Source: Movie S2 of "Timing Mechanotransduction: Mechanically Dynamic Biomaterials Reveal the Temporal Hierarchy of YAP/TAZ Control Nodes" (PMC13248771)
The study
The authors make polyacrylamide hydrogels carrying RGD adhesive peptides and disulfide crosslinks. Adding glutathione (GSH, 1 mM) to the medium cuts the crosslinks, so the gel softens under cells that are already attached. They follow how adhesions, cytoskeleton, nucleus and YAP/TAZ respond over time.

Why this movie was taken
To follow focal adhesions live during softening. The cells are WI38 human fibroblasts transduced with Venus-Vinculin (grey here), a marker of mature focal adhesions, on a gel of about 12 kPa at the start. The magenta line is the nuclear outline, obtained from Hoechst staining. Single panel. Confocal, 63X oil objective; z-stacks of 20 µm (26 planes, 0.8 µm apart) with autofocus, because the gel surface shifts in z, and a 30 s pause between rounds. Gels of this type reach about 2.5 kPa after 60 min in GSH. No clock or scale bar is visible in the frames supplied; the frame interval, exact period covered, and whether frames are single planes or projections are not stated.

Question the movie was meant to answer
What happens to vinculin-marked adhesions in different parts of the cell, including under the nucleus, as the gel softens?

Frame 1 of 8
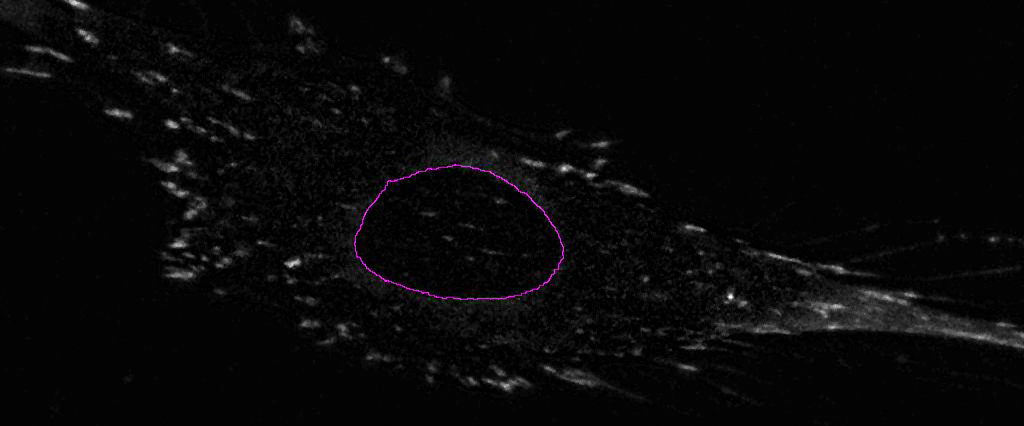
This WI38 fibroblast is holding itself spread by pulling on the gel. Integrins bind the RGD peptides, talin links them to actin, and myosin II tension stretches talin, exposing sites that recruit vinculin, which strengthens the link to actin. A stiff gel resists the pull, so tension and adhesions sustain each other. GSH will cut the disulfide crosslinks and lower that resistance while leaving much of the ligand in place, testing which adhesions depend on stiffness.

At this point the cell looks well anchored. Venus-Vinculin is concentrated in elongated plaques along the margins, many aligned with the cell's long axis, as expected where stress fibres pull on them. Beneath the nucleus there are only a few small, faint streaks, so adhesions exist there but carry less vinculin, perhaps because they bear less force. The weak haze around the nucleus is probably unbound, cytosolic vinculin.

The cell narrows into a process with plaques along its length and a strong, smooth, concave edge, which suggests a tensed actin bundle; its higher diffuse signal may partly reflect thickness. Faint beaded threads beside it could be retraction fibres or thin protrusions. Whether GSH is already present cannot be told, so I take this as the reference state.

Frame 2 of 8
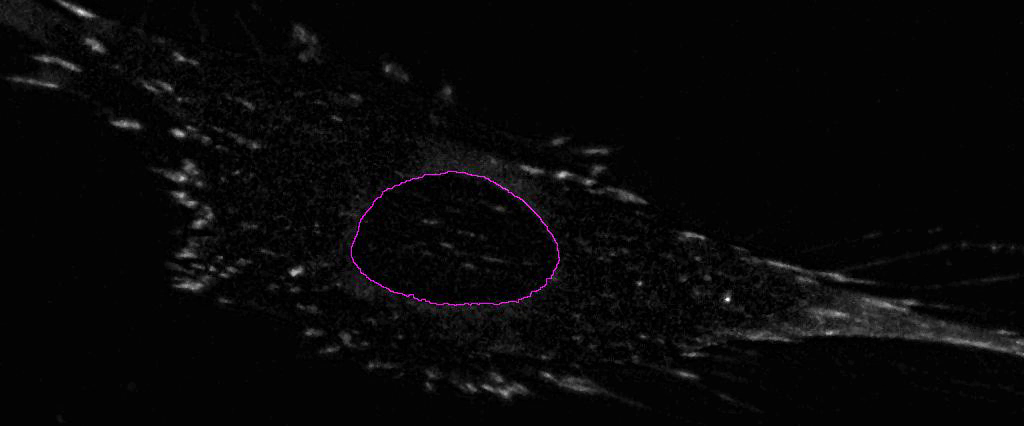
The cell is pulling its two ends slightly closer together while keeping nearly all its adhesions. Individual plaques can be followed from the previous frame. The whole cell has drifted one way, which may be stage or gel movement, but on top of that the plaques on the broad side have shifted toward the nucleus and those on the tapered side slightly toward them. Drift alone cannot do this, and uniform gel swelling would spread the plaques apart. The likely cause is a gel that yields to steady myosin tension, carrying bound integrins inward; without marker beads, sliding of adhesions over the gel remains possible.

Marginal plaques keep their shape, orientation and Venus-Vinculin, so they still appear loaded. A few streaks just inside the broad edge look fainter, perhaps early vinculin loss or a focus difference. The streaks under the nucleus persist, and the nuclear outline is barely changed. If softening has begun, the first response is therefore displacement rather than disassembly.

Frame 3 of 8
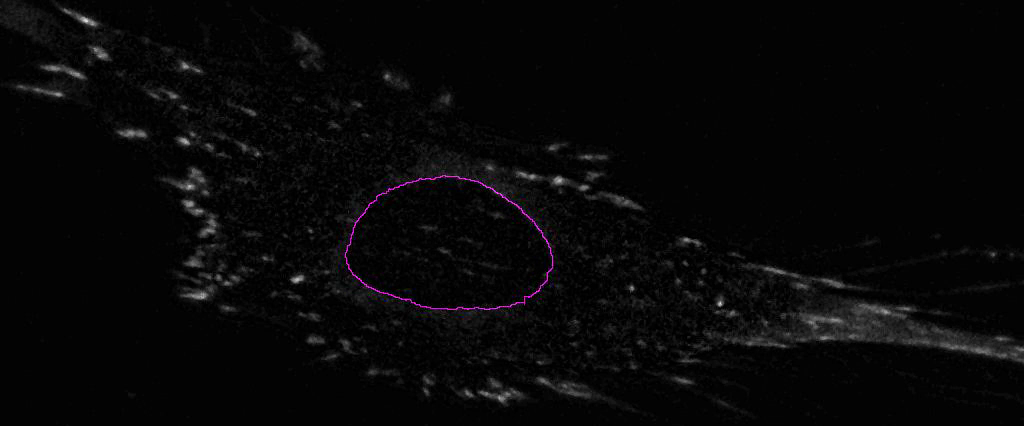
The fibroblast keeps shortening along its long axis, by roughly a couple of percent between the broad margin and the base of the tapered process, while its adhesions stay engaged. Plaques at the two ends again move toward each other, on top of a shared drift. Neighbouring plaques on the broad margin travel together with almost unchanged spacing, which fits integrins held on a gel that is yielding to myosin tension better than plaques slipping one by one, though without beads sliding is not excluded.

These marginal plaques keep most of their Venus-Vinculin and their elongated shape, so they probably still carry load. The streaks beneath the nucleus can still be matched but look slightly fainter, as do the threads beside the process; this could be early vinculin loss where adhesions began weak, or a small focus change. The nucleus keeps its size and shape and has edged toward the broad side, slightly more than the streaks under it, so it may not be tightly coupled to them.

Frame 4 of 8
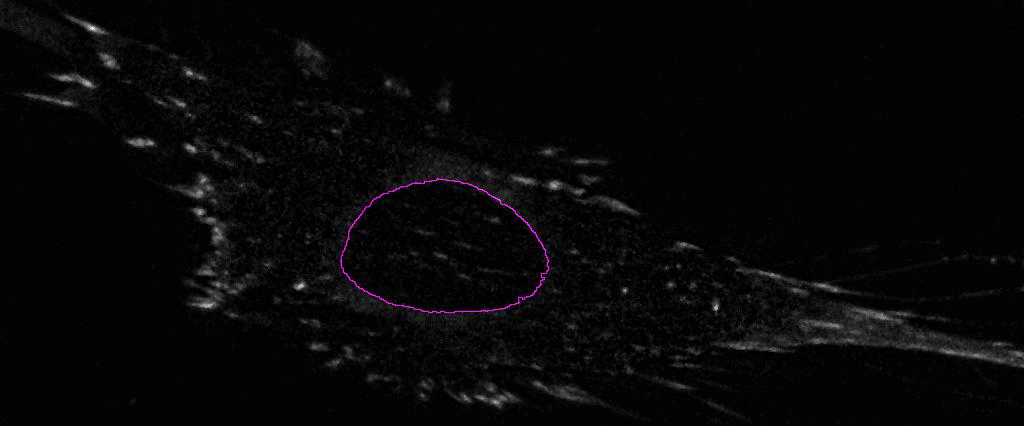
The fibroblast is still drawing itself in, by another two to three percent along its long axis. Plaques on the broad margin move furthest toward the nucleus, those partway in move much less, and those near the tapered process move slightly the other way. This graded inward movement is expected if myosin tension shortens the cell while its adhesions hold on to a yielding gel, though sliding is still possible.

Most marginal plaques keep their Venus-Vinculin and orientation, so they probably remain loaded. One pointed plaque on the broad edge now trails a longer faint tail outward, perhaps because its inner end is pulled in faster than its outer tip. Several smaller plaques behind that edge have dimmed, a possible sign of selective vinculin loss, with focus an alternative.

The streaks beneath the nucleus, which I called fainter last time, are at least as clear now, so that dimming was probably focus, not disassembly. The nucleus again moves slightly toward the broad side without clear change in outline.

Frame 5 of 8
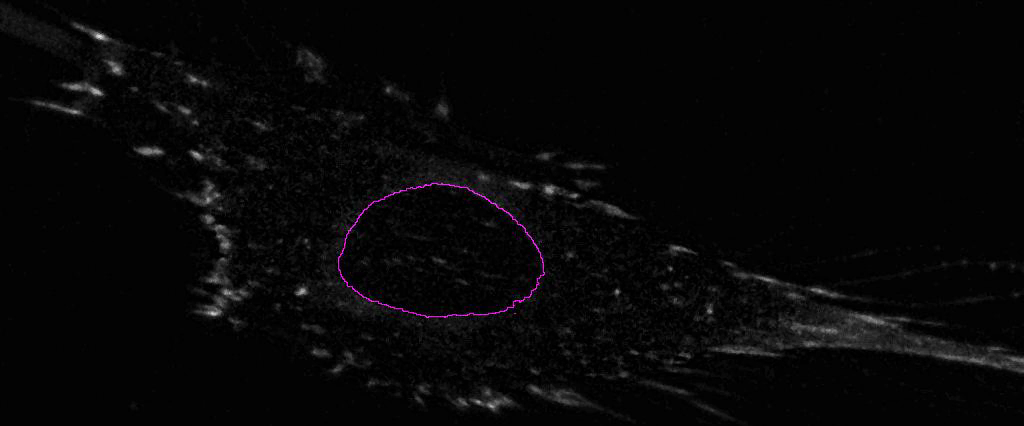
The fibroblast keeps contracting, by a little over two percent between its broad margin and tapered side, so shortening has neither slowed nor sped up. Both ends still contribute: plaques on the broad margin move toward the nucleus, those partway in hardly shift along this axis, and the nucleus and the plaques at the base of the process move together the other way. The shortening therefore falls almost entirely between the broad margin and the nucleus, a gap that closes by about four percent in this interval, while the distance from nucleus to process base hardly changes. Myosin tension gathering a softened gel with integrins still attached fits this if the broad side yields more, although sliding cannot be ruled out.

The larger marginal plaques keep their orientation and most of their Venus-Vinculin, so the cell has moved them without dismantling them. Some small plaques behind the broad edge have become more diffuse, which strengthens the hint of selective vinculin loss there, though focus could contribute.

The streaks beneath the nucleus are fainter again but still traceable; having dimmed and recovered before, they are not yet evidence of disassembly. The nucleus keeps its outline, so the shortening has not visibly deformed it in plan view.

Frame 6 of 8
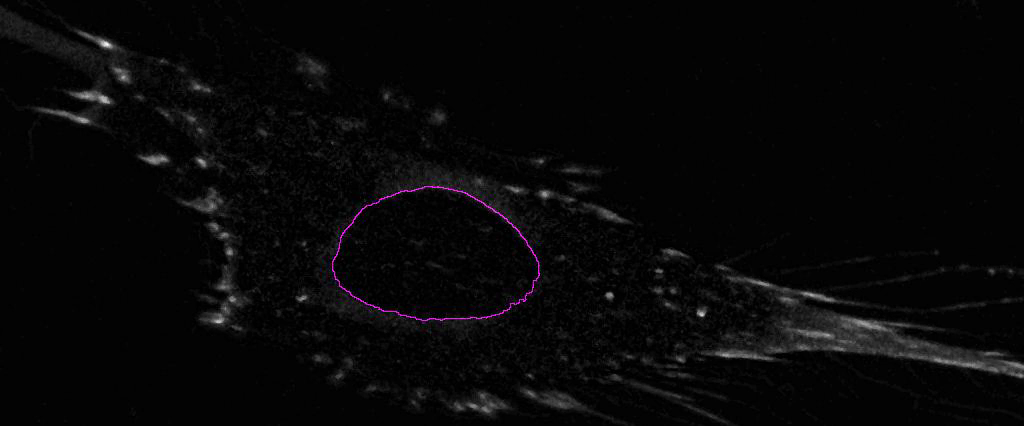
The fibroblast keeps gathering itself in, by roughly another two percent between the broad margin and the base of the process. Most marginal plaques remain elongated and rich in Venus-Vinculin, so they are probably still attached and loaded as they are drawn inward. Just behind the broad edge, however, the small plaques drop sharply, to about half their previous total area, leaving mainly the row along the margin. Adhesions inside the cell may be losing vinculin while those at the edge keep it.

Beads on the thin threads beside the process barely move along the cell axis, while plaques at the process base move clearly toward the cell body. The threads are therefore not simply being carried along with the base. They could be retraction fibres held to gel further out, where the cell's pull is weaker. More threads are visible now, including below the process and near the broad side; a focus change explains this better than sudden outgrowth.

Streaks beneath the nucleus are also fainter and fewer. The perinuclear haze is clearer along one flank only, so a higher or tilted optical plane there could hide adhesions; vinculin loss remains possible. Two compact puncta between nucleus and process have brightened, perhaps vesicles rather than adhesions. The nucleus shifts slightly toward the broad side, unchanged in size and shape.

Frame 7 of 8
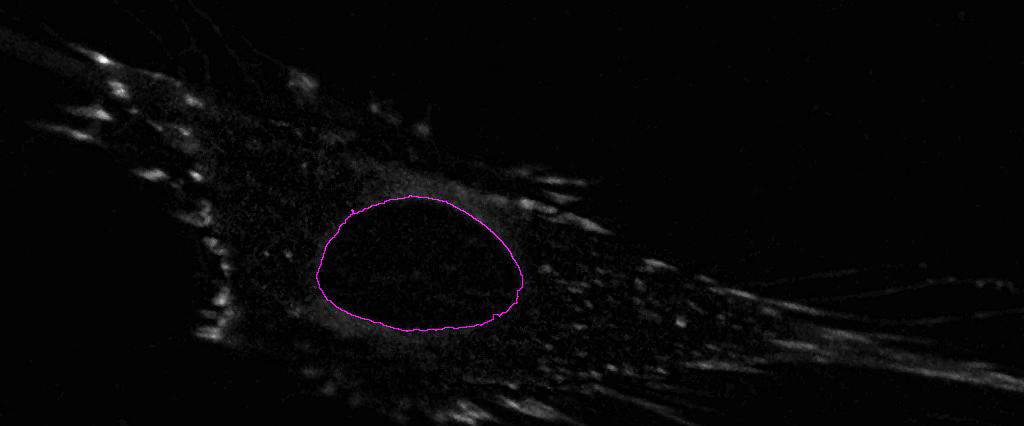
The fibroblast keeps contracting, by about another two percent between its broad margin and the process base, and its marginal plaques mostly remain rich in Venus-Vinculin. They probably still bear load as the gel yields, with sliding still possible.

Beneath the nucleus the vinculin streaks have now almost vanished, and a compact bright plaque between the nucleus and the broad edge has faded too. Low-tension adhesions could be releasing vinculin there first, but the perinuclear haze has strengthened on all sides, so an optical plane above the adhesions could also hide them. Between nucleus and process, many short streaks have appeared, mostly aligned with the cell's long axis as adhesions under tension would be, while the compact puncta and the process's diffuse signal have dimmed. That suggests a plane closer to the gel on this side, so a tilted or unevenly deformed surface may explain both changes better than simultaneous assembly and loss.

The whole field has shifted along the cell axis this time, threads included. Allowing for that, the beaded threads still lag the process base by about as much as before, which supports the idea that they are held to gel the cell displaces less. The nucleus edges closer to the broad margin without a clear change in size or shape.

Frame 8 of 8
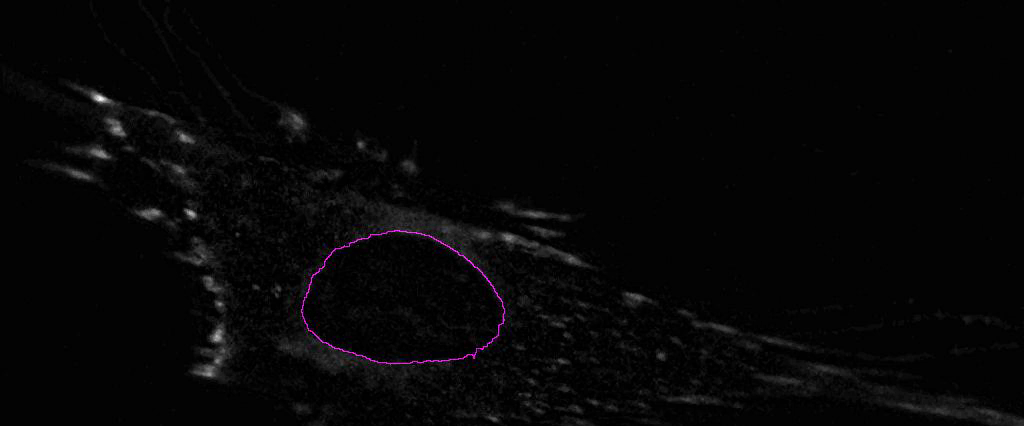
The fibroblast is still drawing itself together, by about another three percent, so contraction has not levelled off by the last frame. The field has shifted again; measured against the beaded threads, which the cell displaces least, the broad margin and the process side both move inward by similar amounts, and small puncta beside the nucleus move little. The nucleus and the adhesions on its process side travel almost together, so most of the shortening again lies between nucleus and broad margin. This suits myosin tension acting through attached integrins on a yielding gel, without excluding sliding.

Most plaques on the broad margin still carry Venus-Vinculin, so peripheral adhesions have mostly been displaced rather than dismantled, but one cluster at the upper part of its concave edge has shrunk and become more diffuse. The process fades along its whole length, threads included, more likely from leaving the optical plane than from losing vinculin all at once. Adhesions below the nucleus have largely left the field and cannot be counted as lost.

Under the nucleus, vinculin is as weak as in the previous frame, with only faint patches and a thin streak left, so the loss of signal there has lasted and is not a one-frame flicker. It could mean release from low-tension adhesions or a higher focal plane. The nuclear outline is little changed.

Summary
A fibroblast stays spread because integrins hold the gel's RGD peptides while myosin II pulls on them through actin and talin. Vinculin, recruited to stretched talin, reinforces that link. When the gel yields, bound adhesions can be pulled inward before they come apart.

No clock or GSH time is given, so I can time events only by frame. In frame 1 the cell has plaques rich in Venus-Vinculin along its margins and faint streaks under the nucleus. From frame 2 through frame 8 it shortens by one to three percent per frame without levelling off, roughly 13–15% in total between the broad margin and the process base. Nearly all of this lies between the broad margin and the nucleus. Most peripheral plaques are carried along while still vinculin-positive. Small plaques behind the broad edge decline from frame 2, most steeply between frames 5 and 6. Streaks under the nucleus fluctuate in frames 1–5, weaken in frame 6 and are almost gone in frames 7–8. The nucleus keeps nearly the same size and outline. Myosin tension on a softening gel is the likely cause, but sliding of adhesions was not excluded.

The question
The movie answers partly. Many peripheral plaques survive and move inward (compare frames 1, 5 and 8), although clusters on the concave broad edge become more compact and some lose signal. Small plaques behind that edge are mostly lost by frame 8, to about a fifth of their starting area. Under the nucleus, vinculin streaks are visible in frames 1–5, fewer in frame 6 and very faint in frames 7–8. Large marginal plaques elsewhere stay bright, so general bleaching does not explain this. It fits earlier loss from weak central adhesions, but stronger perinuclear haze in frames 7–8 means a higher focal plane over a deformed gel could also hide them. Plaques below the nucleus leave the field. One cell, without an untreated control or bead markers, cannot tie these changes to softening.

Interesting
1. Shortening is uneven around the nucleus. The gap from its edge to the broad margin roughly halves between frames 1 and 8, while its distance to plaques on the process side hardly changes. Through frame 6 the nucleus also moves about twice as far along the cell axis as the streaks beneath it. It may be coupled to the process side while the broad side gives way. I am confident of the geometry but not of the cause. Beads in the gel, labelled actin and nesprin/LINC disruption would test it.

2. The ragged broad edge becomes a smoother, concave row of plaques by frames 5–8, as the small plaques behind it fade. A contractile actin arc may be redistributing load among the remaining adhesions. Confidence is moderate. Image actin and myosin, then cut the arc by laser and measure recoil.

3. Many short streaks aligned with the cell axis are visible between nucleus and process in frames 7–8. They could be small new adhesions forming as others weaken, or existing ones brought into focus. Confidence is low. Compare full z-stacks using paxillin with vinculin, including cells on non-cleavable gels given GSH.

